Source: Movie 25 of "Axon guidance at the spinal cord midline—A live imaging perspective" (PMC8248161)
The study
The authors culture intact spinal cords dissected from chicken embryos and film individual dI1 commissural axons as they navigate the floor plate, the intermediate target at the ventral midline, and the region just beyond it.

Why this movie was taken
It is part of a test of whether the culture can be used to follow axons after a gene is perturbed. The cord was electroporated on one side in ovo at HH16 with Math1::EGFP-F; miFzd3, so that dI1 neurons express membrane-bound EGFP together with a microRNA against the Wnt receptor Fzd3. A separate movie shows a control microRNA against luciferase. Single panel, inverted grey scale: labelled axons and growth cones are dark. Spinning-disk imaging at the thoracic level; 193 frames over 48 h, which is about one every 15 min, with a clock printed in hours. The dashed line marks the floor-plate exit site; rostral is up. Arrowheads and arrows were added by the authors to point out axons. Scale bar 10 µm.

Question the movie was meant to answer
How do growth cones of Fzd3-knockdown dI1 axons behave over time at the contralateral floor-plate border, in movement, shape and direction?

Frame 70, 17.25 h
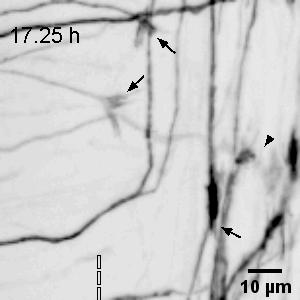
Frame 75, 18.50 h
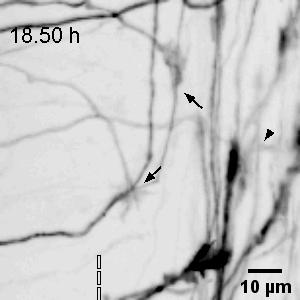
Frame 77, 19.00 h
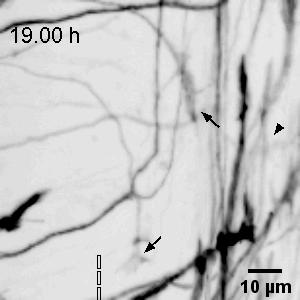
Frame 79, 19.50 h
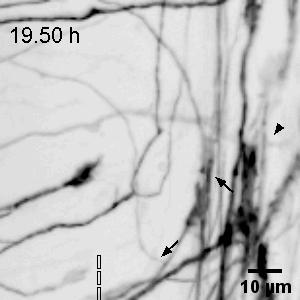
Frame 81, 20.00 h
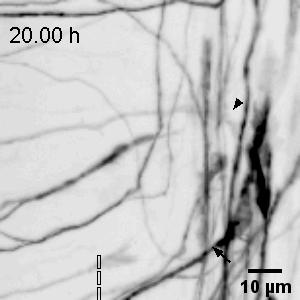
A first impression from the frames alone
Caudal errors cluster in a time window, then readable headings become all rostral. Seen: caudal runs or turns occur at about 16-20.75 h and 22-24.75 h, and probably at 29.75-30.5 h. From 31 to 45.75 h every cone that can be followed in the tract runs rostrally. A late faint cone still points a caudal prong and forks at 45-45.25 h before it is lost, so caudal probing has not stopped. Inference: the filling tract may act as a polarised scaffold that rescues late Fzd3-knockdown cones, or knockdown may fade. A selection effect is a serious alternative, because many late cones enter from the caudal edge having already turned elsewhere.

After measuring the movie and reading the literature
Late wrong turns are unproven, not gone
In one film of spinal cord axons lacking a steering receptor, five wrong-way runs are seen before 31 hours and none is completed afterwards, but only one late axon could be followed to a finished turn, and the one sister film opened shows a clear wrong-way turn at about 40 hours, so a late correction is not shown.

Fzd3 helps axons that have crossed the floor plate turn towards the head; when it is knocked down in chick dI1 neurons, some turn towards the tail. The first reader saw that in this film tail-ward events fall between 16 and 30 h and that later readable cones run rostrally, and asked whether the growing tract rescues latecomers. The tests that would settle this, exit-to-turn scoring in several cords, Fzd3 staining over time and tract ablation, cannot be run on these files.

The list of events is largely right. I count five caudal events before 31 h, four clear and one whose end depends on the authors' arrow, and no completed caudal turn afterwards. Late cones that can be tracked in the tract run rostrally, one at about 56 um/h.

The change in rate is not shown. Many late cones are first seen at the lower edge, already rostral. Of about five late axons seen leaving the floor plate, one completes a turn, rostrally at 38-39.25 h. The other four stall, fade or are lost, two after sending a prong caudally at about 43 h and 45 h. By unblinded eye, about four of ten early exit-followed axons went caudal. Even a generous zero of five late would not differ detectably (Fisher p = 0.23); this is lack of power, not evidence of equality.

The second knockdown film, Movie 24, speaks against a general late stop. One axon reaches the exit at 39.25 h, turns and runs caudally out of the field by 40.5 h, beside axons that other cones had followed rostrally within the hour. A second, faint and arrowed, probably does so at 44.75-47 h; at least one other late cone went rostrally. So in that film a filled tract and elapsed time did not suffice for every axon. The control film, sampled only and fading late, cannot serve as a time-course control.

Two results go against my reading: the Movie 25 kymograph shows no obvious late caudal streak, and no late cone enters from the top edge running caudally, though only one did so earlier.

The paper reports caudal turns and stalls (Fig. 12) and suggests that axons follow one another into errors. It does not plot knockdown direction against time in what I read. Fig. 7j shows unperturbed late axons turning sooner, which is timing, not direction.

I put sparse sampling and entry selection in one field at about 70%. The cause is untested, and a partial local decline remains possible.

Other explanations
1) The early tract partly biases late knockdown cones rostrally (about 10%). For: followable late tract cones run rostrally along dense axons; no late caudal streak in Movie 25. Against: 1 clear and 1 probable late caudal turn in Movie 24 beside an existing tract; event 1 in Movie 25 ran caudally along tract axons at 16 h; only 1 late exit-to-turn case in Movie 25.
2) Knockdown fades late (about 8%). For: plasmid-borne, could weaken; not measured. Against: EGFP and the microRNA share a transcript (Fig. 12a) and bright late cones still carry label, though label is not proof of knockdown; Movie 24 has a caudal turn at 39-40 h.
3) Late cones differ in identity or in knockdown strength (about 7%). For: many late rostral tract cones are dark, and the late exit cones that probe caudally are fainter. Against: early dark cones went both ways; numbers too small.
4) Attention bias from display (about 5% as the main cause; may add to the leading reading): all the authors' marks in Movie 25 are on events up to about 30.5 h; projections have 0.8-2% of pixels below level 10. Against: many unmarked late cones were followed here.

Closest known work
Nearest opened: PMC8248161 (source): same axons and knockdown, caudal turns, stalls, caudal following; late exits turn sooner in unperturbed cords. Differs: no direction against time. What would be left as new is only a late fall in caudal turns, and that is not established here.
PMC10617602 (Cables1, opened at passages): same ex vivo assay, 24 h; caudal turns, stalls and overshoots at exit counted (60 axons per condition). Differs: other gene; no time course of direction in the passages read.
PMC3639936 (chick dI1 axons, opened at passages): tested guidance between dI1 populations of opposite sides; restoring the interaction did not rescue caudal errors, and ablating one side did not disturb the other. Differs: opposite-side populations and BMP receptor manipulation.
PMC5779225 (Shisa2/Fzd3, abstract only): randomised anterior-posterior turning when Shisa2 is kept on or Wntless is lost.
PMC5154073 (zebrafish fzd3a, abstract opening only): planar polarity genes needed for commissural guidance.
PMC3510048 (zebrafish rb1, abstract opening only): early retinal axons pioneer the tract for later ones, a general precedent for a scaffold.

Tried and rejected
Kymographs of tract strips in three movies: the authors' arrows dominate the caudal streaks, so no caudal fraction was taken; they do show no obvious late caudal streak in Movie 25, which counts against my reading. Tracker: jumps between cones and arrows in crowded places (e.g. frames 155-156), used only for rough speeds; its Movie 24 caudal track may follow the authors' arrow, so that turn rests on the visible cone. Profile centroid of the faint 42-43.5 h cone: contaminated by neighbours. First tracker run failed. Gain 1.5 erased the faint cones. Movie 26 as a time-course control: sampled, fades and fragments late. Axon counts are unblinded eye counts. My first wording called Movie 24 decisive and gave 80%; narrowed, since it is one clear axon.

